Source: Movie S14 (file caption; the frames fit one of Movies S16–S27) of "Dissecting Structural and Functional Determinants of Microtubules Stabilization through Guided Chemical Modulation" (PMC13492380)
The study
The authors make paclitaxel derivatives that stabilize microtubules with different lattice structures, and test how motor proteins and the neuronal protein Tau interact with them.

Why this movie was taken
It appears to belong to a cell-free test of Tau binding. Unlabelled, stabilized microtubules of porcine brain tubulin are fixed to glass in a flow chamber; Tau-mCherry is added at 10 nM, then 40 nM, with a 4 min TIRF video at each step. Stabilizer (GMPCPP, paclitaxel, FTX2, 1a or 1b) and Tau concentration are unknown here. Orange is most likely Tau-mCherry; microtubules themselves carry no fluorophore. Single panel, about 7 s between frames; clock 00:00:00 to 00:03:58. No scale bar.

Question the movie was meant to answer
How is Tau distributed along stabilized microtubules, and does this change with time?

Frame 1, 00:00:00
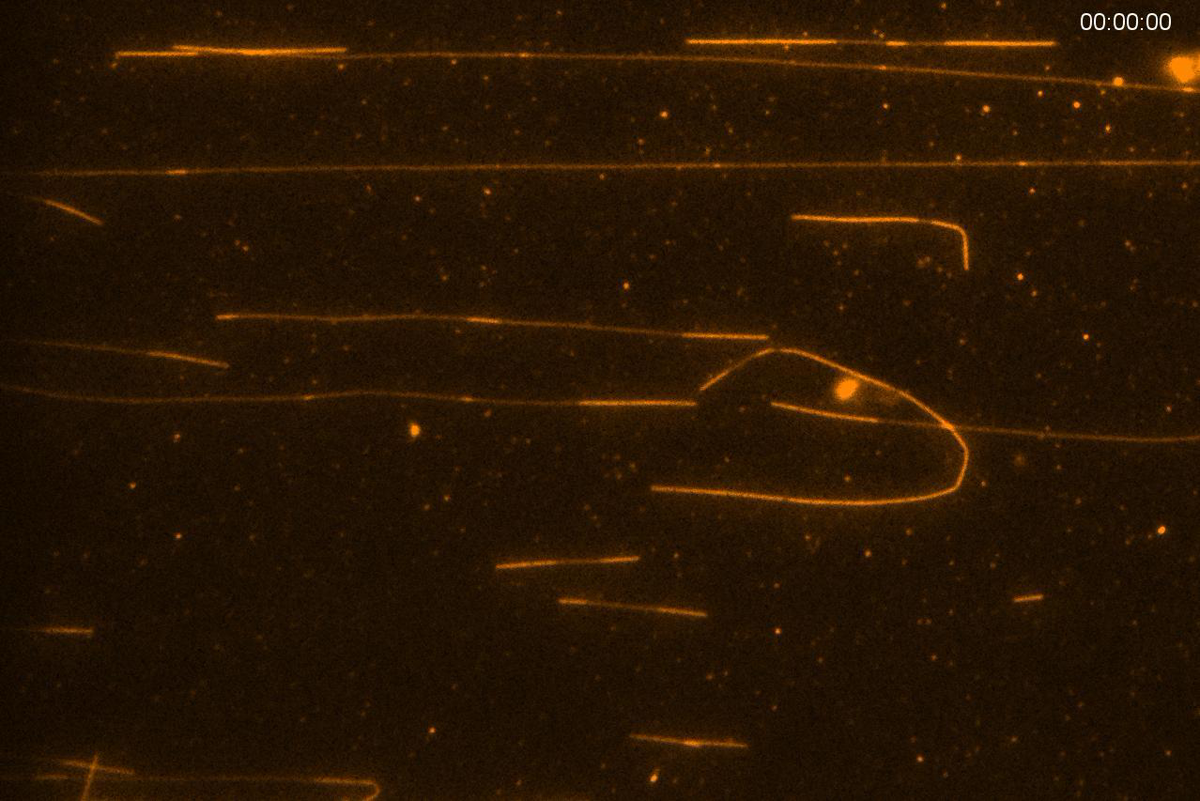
This is a cell-free system: stabilized microtubules of brain tubulin fixed to glass, with Tau-mCherry in solution. The microtubules are unlabelled, so they show up only where Tau sits. A companion recording shows these same microtubules from before Tau arrives, at what is most likely the 10 nM step; this is then the 40 nM step, on microtubules most likely stabilized with paclitaxel. In other work, Tau binds in two modes: single molecules that diffuse and exchange rapidly, and cooperative "envelopes" that last longer and shorten kinesin-1 runs (PMC13128492). Envelopes compact a paclitaxel-expanded lattice, whereas GMPCPP lattices resist compaction and do not support them (PMC13619133). A stabilizer that fixes lattice spacing could therefore alter Tau's distribution.

Tau is already unevenly bound at time zero because the earlier step seeded it. Several long microtubules carry a faint, continuous coat interrupted by dense segments with abrupt ends, often reaching a tip, alongside small isolated patches. Many short filaments, and the hairpin-shaped one, are dense along nearly their whole visible length. The sharply bent filament has dense Tau on both sides of a narrow gap. The hairpin and the lower long filament ending beside it are two pieces of one microtubule, which parted during the earlier recording. These long, static stretches fit envelopes and argue against kinesin motors, which would appear as moving spots. Overlap could explain some bright stretches where filaments cross or run together.

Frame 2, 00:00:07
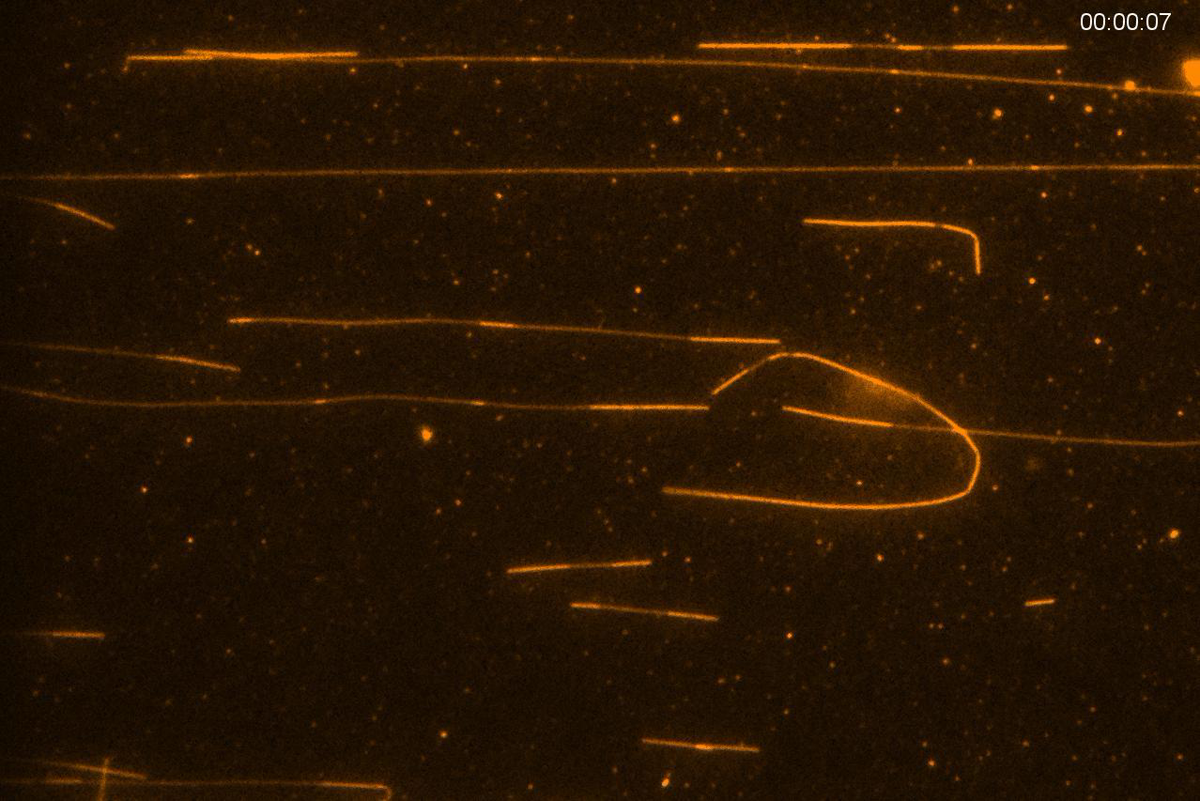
Tau's dense segments appear to be extending from their boundaries into sparsely coated lattice. After allowing for a shift of the whole field, the narrow gap on the bent filament is smaller, mainly because its longer dense segment advanced. Dense Tau near microtubule ends has also moved slightly inward on several long filaments. On the hairpin, the patch at its upper free end seems longer and the small gap near the upper bend is tighter, while the sparse stretches keep their faint coat.

Edge growth is what cooperative envelopes would produce: Tau arriving from solution is probably retained preferentially beside Tau already bound. The steps are small, and the dense segments also look somewhat brighter, so sharper focus could exaggerate the change; later frames must confirm a steady advance.

The bright blob beside the hairpin has gone, probably a loose protein aggregate leaving the thin illuminated layer. The haze left there is not Tau unloading from it, because the earlier recording of these microtubules already shows a haze at this spot.

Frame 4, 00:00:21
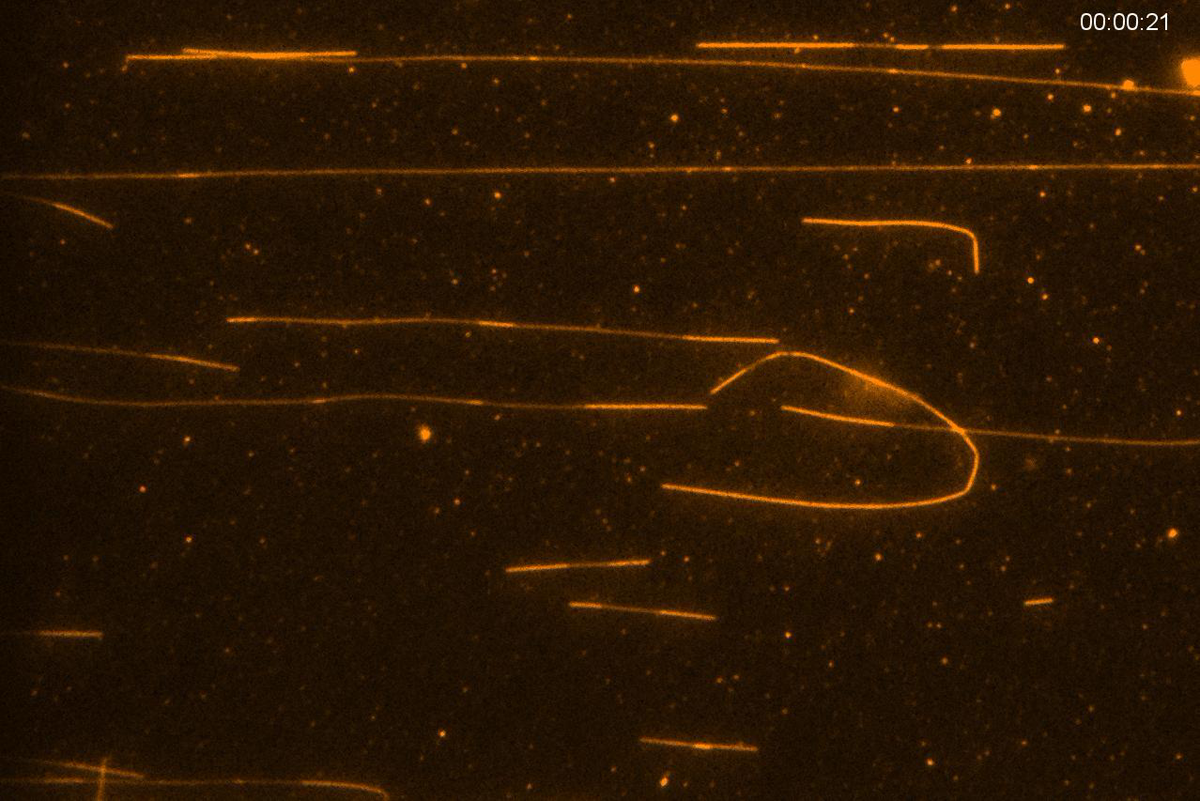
Tau's dense segments keep spreading and now join: on the bent filament, the last sparse gap narrows and then fills, leaving dense Tau apparently continuous from end to end and around the bend. On the segmented filament near the top, the gap between the middle and outer segments shrinks from about 2.5 to 1.1 µm as both facing edges advance by similar amounts. The dense ends of the two long filaments that finish near the hairpin lengthen inward by smaller amounts. This repeated advance makes focus alone an unlikely explanation.

Tau also starts a new dense patch. On the hook-shaped filament at the edge of the field, a small spot appears within the sparse stretch at 00:00:21, away from the dense ends. Most gain still comes from boundary growth. Some edges only creep, including the one on the filament crossing the hairpin, perhaps reflecting local lattice differences. In other work, GMPCPP lattices, which resist compaction, do not support well-developed envelopes (PMC13619133). A companion recording of this study that is most likely the GMPCPP case shows Tau as a faint, even coat without sharp-edged segments, so these microtubules probably carry another stabilizer.

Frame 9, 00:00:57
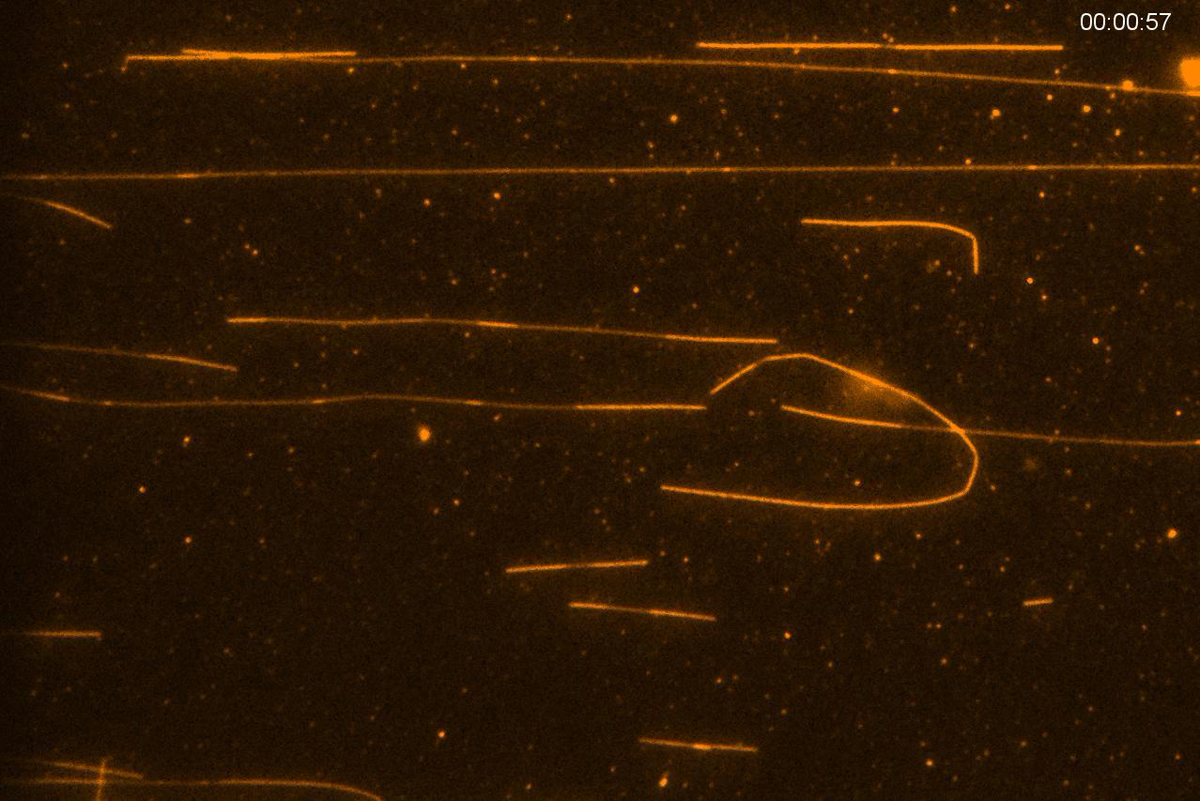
Tau's dense segments keep growing from their edges, and new patches keep starting. On the segmented filament, the middle and outer segments merge by about 00:00:43, and the long inner segment advances about 2 µm until only a narrow gap remains; the middle segment's facing edge barely moves, so the two edges of one gap grow at different rates. The sparse stretch near the hairpin's upper bend shrinks almost to a seam. The dense ends of the two long filaments beside the hairpin creep inward, as does the edge on the crossing filament. At the far end of the lower long filament, a small dense patch appears within sparse lattice at 00:00:57, separate from the dense stretch spreading in from beyond the field. On the hook-shaped filament, the new patch lengthens in both directions and joins the dense end.

The hairpin's upper arch flattens between two corners, and the bent filament's rounded turn becomes more angular, as if slack were taken up between anchor points. Compaction of the lattice under Tau would do this, as reported for Tau on paclitaxel-stabilized microtubules (PMC13714281), and the hairpin had already parted from its neighbour while Tau spread along both. Partial detachment from the glass could change the shapes too.

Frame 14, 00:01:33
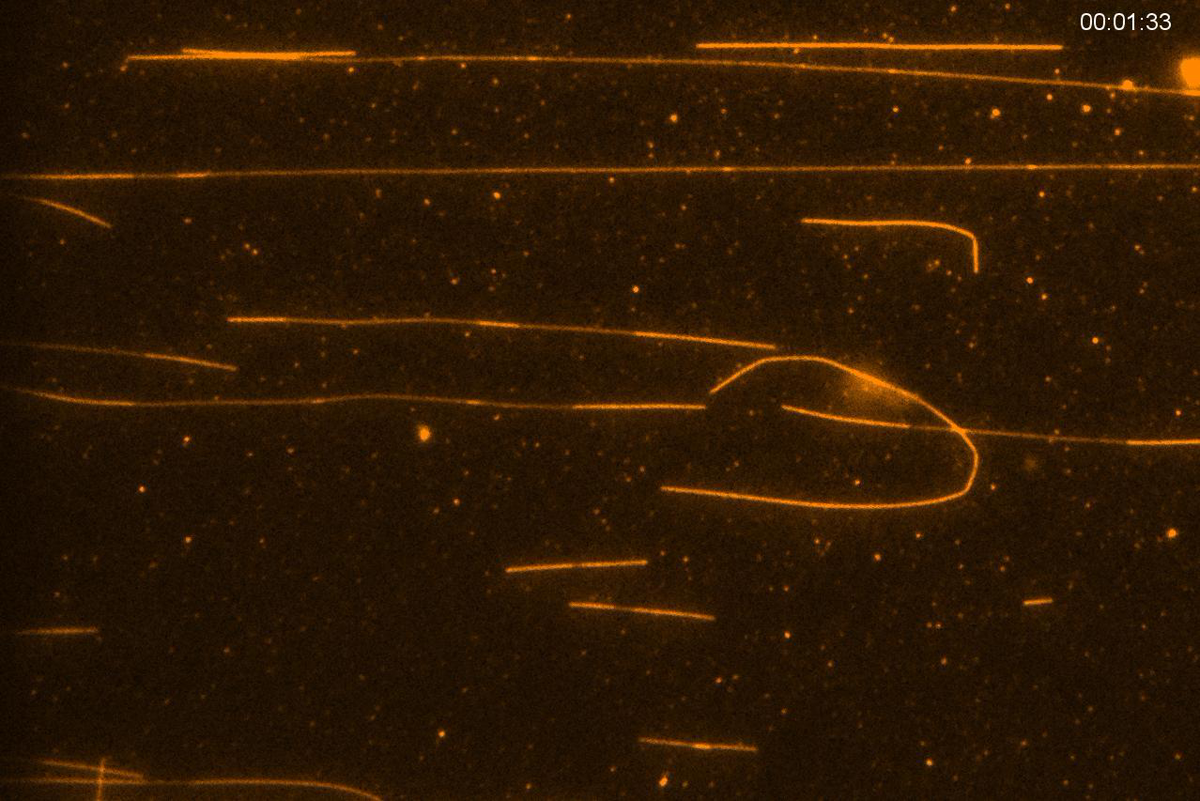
Tau spreads both from existing edges and from new patches ahead of them. On the very long, straight microtubule, one dense segment enters from beyond the field while a separate patch starts in front of it at 00:01:04; the patch lengthens, and the two join by about 00:01:33, with sparse lattice still ahead of the older patch. The new patch at the far end of the lower long filament joins its incoming segment by 00:01:12, and another small patch starts on the mostly sparse filament beneath the segmented one. These starts show that nucleation still contributes at this Tau concentration, although edges do most of the filling.

Edge speed differs greatly on one microtubule. On the filament crossing the hairpin, a dense segment enters from beyond the field and covers about 4.5 µm between 00:01:04 and 00:01:33, roughly 150 nm/s, while the edge facing it moves about 0.7 µm. Lattice state or protofilament polarity might set these rates. The last gap on the segmented filament closes by about 00:01:26. The dense tip segment on the long filament just above the hairpin barely moves at first, then extends inward faster.

Midway through, the hairpin's upper corner rounds out and the tip of the filament above it swings toward the hairpin. Release from glass attachments probably explains this, perhaps under tension from Tau-driven compaction, though the frames do not measure lattice spacing.

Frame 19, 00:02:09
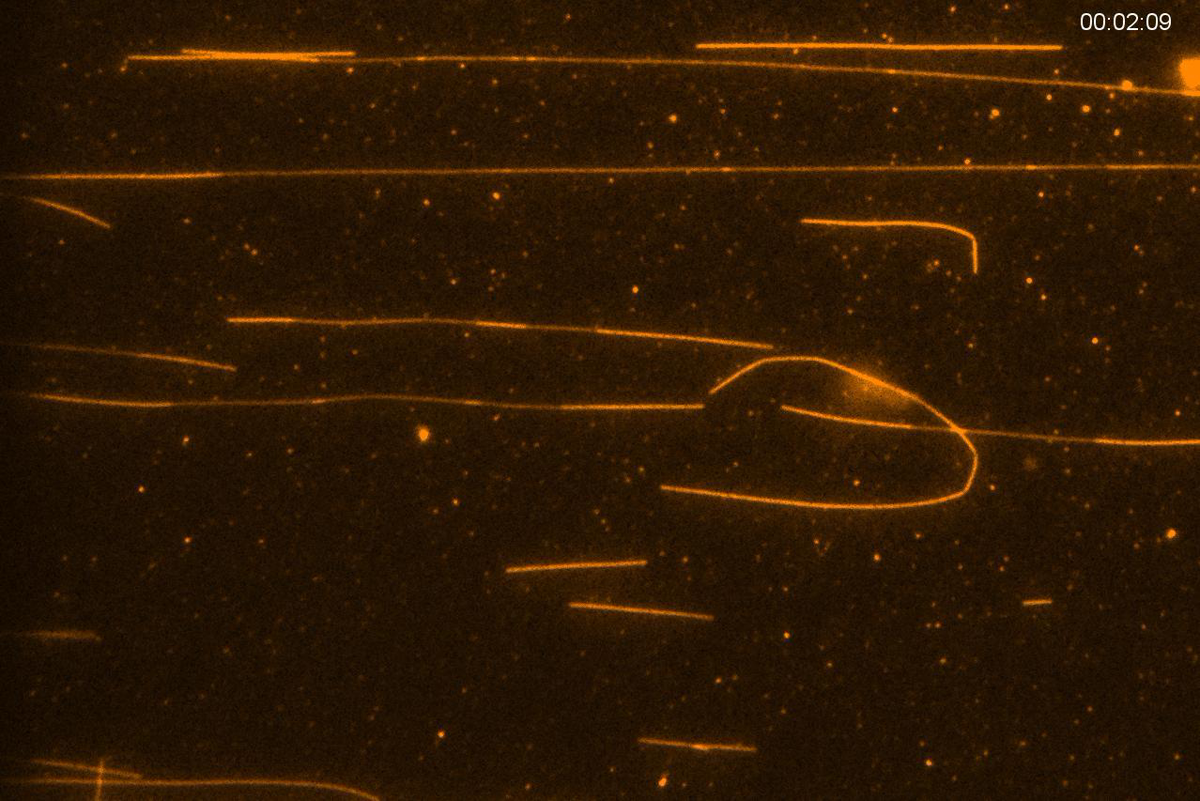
Tau's dense segments keep growing from their edges and merging. The largest advance is on the lower long filament, where the segment far from the hairpin moves about 3.3 µm into sparse lattice while the tip segment gains about 0.9 µm. On the upper one, the tip segment advances about 3 µm, and the patch and far-end segment each lengthen by less than 1 µm. On the very long, straight microtubule, the stretch entering from beyond the field closes the sparse gap to the older patch by about 00:02:02, mostly by its own advance, while the older patch grows about 1.3 µm on its other side. The incoming segment on the filament crossing the hairpin still outpaces the edge facing it. The last gaps in two short filaments below the hairpin also fill. These differences along one microtubule suggest that local lattice state or edge orientation, rather than Tau supply, sets the rate.

The free tips of the two long filaments ending near the hairpin retreat by 0.1–0.2 µm while nearby particles stay put. Tau-driven lattice compaction would do this, but so would small movements of loosely held ends. The hairpin holds its relaxed shape, and long sparse stretches remain, so the coating is not yet at a steady state.

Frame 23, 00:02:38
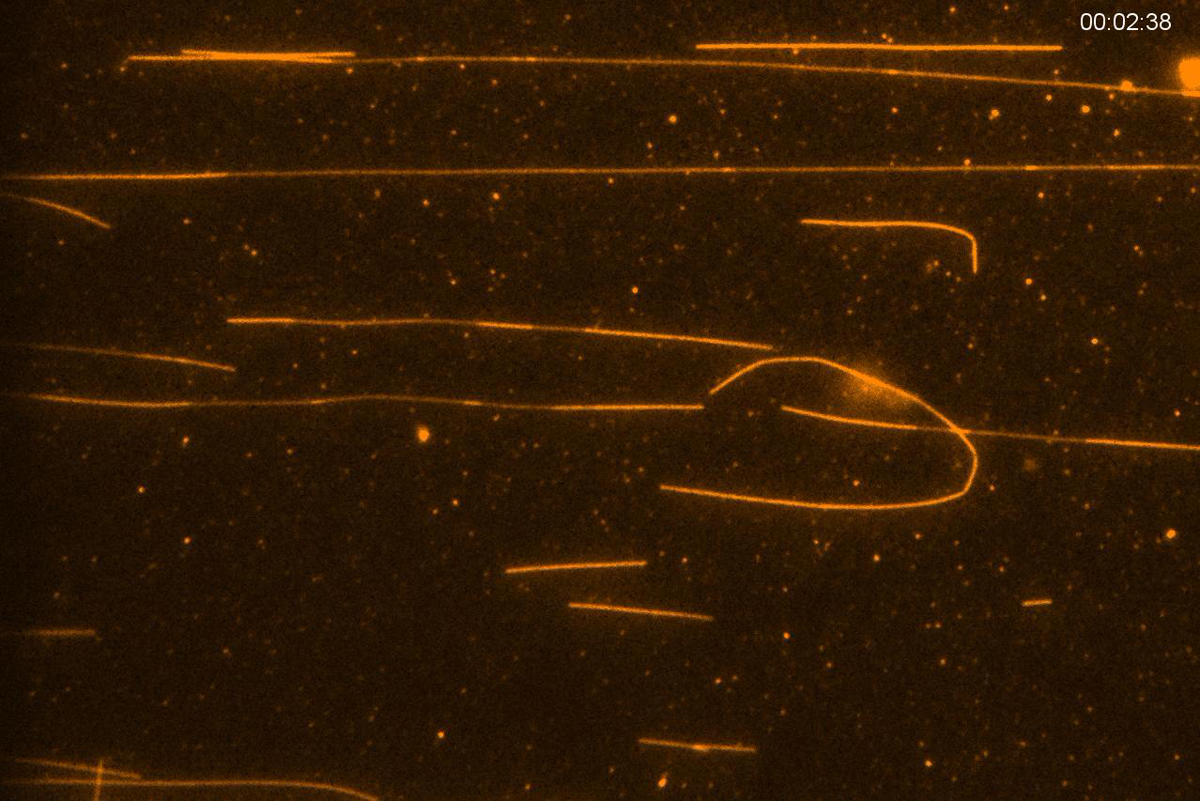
Tau's dense segments keep spreading from existing edges, but the fast ones have slowed. On the lower of the two long filaments ending near the hairpin, the segment far from the hairpin still leads, moving about 1.5 µm into sparse lattice against about 0.9 µm for the tip segment. On the upper one, the tip segment gains only about 1 µm, a clearly lower rate than before, and the middle patch's facing edge advances about 0.5 µm. Edge speed therefore varies with time as well as place, perhaps as Tau meets different stretches of lattice, so edge orientation alone is an unlikely control.

The filament crossing the hairpin straightens between 00:02:09 and 00:02:17 and then stays straight: its Tau-dense outer part swings from a shallow bow into line. So sudden a change suggests a glass attachment letting go, possibly under tension from Tau-driven compaction, though thermal motion of a loose stretch could suffice. Its incoming dense edge creeps on slowly across this change, while the hairpin holds its shape.

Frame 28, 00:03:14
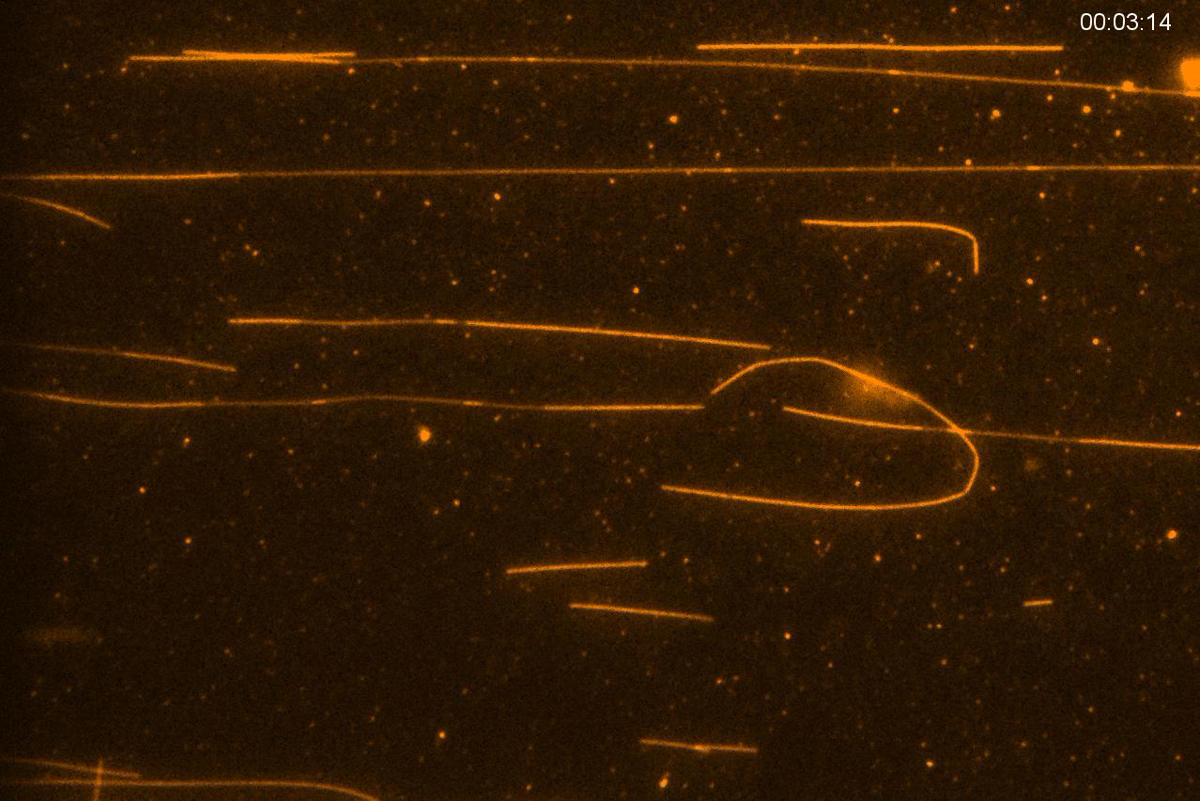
Tau's dense segments keep growing, another pair merges, and a new patch starts. On the upper of the two long filaments ending near the hairpin, the tip segment speeds up again and covers about 3.5 µm; only a thin gap separates it from the middle patch at 00:03:07, and this is closed at 00:03:14. Nearly all of this gap was filled from the tip side. On the other side of the middle patch, a small dense spot appears within sparse lattice at 00:03:07, about 2 µm beyond the patch, and by 00:03:14 it has lengthened in both directions while the patch's far edge advances toward it, leaving a narrow sparse seam. Tau thus still starts new dense patches late, and may do so more readily near dense Tau. This filament's free end also draws back about 0.2 µm against nearby particles. That fits Tau-driven lattice compaction, although a loosely held end could move the same way. Edges on the lower filament, the very long straight microtubule and the crossing filament creep on.

A short Tau-coated microtubule at the edge of the field, already dimmer than at first, sharpens at 00:02:46, then blurs abruptly at 00:02:53, tilts and remains a faint haze. It has probably lifted partly off the glass while its neighbours stay sharp; its dimming is therefore not evidence of Tau unbinding. The hairpin and bent filament, already densely coated, hold steady.

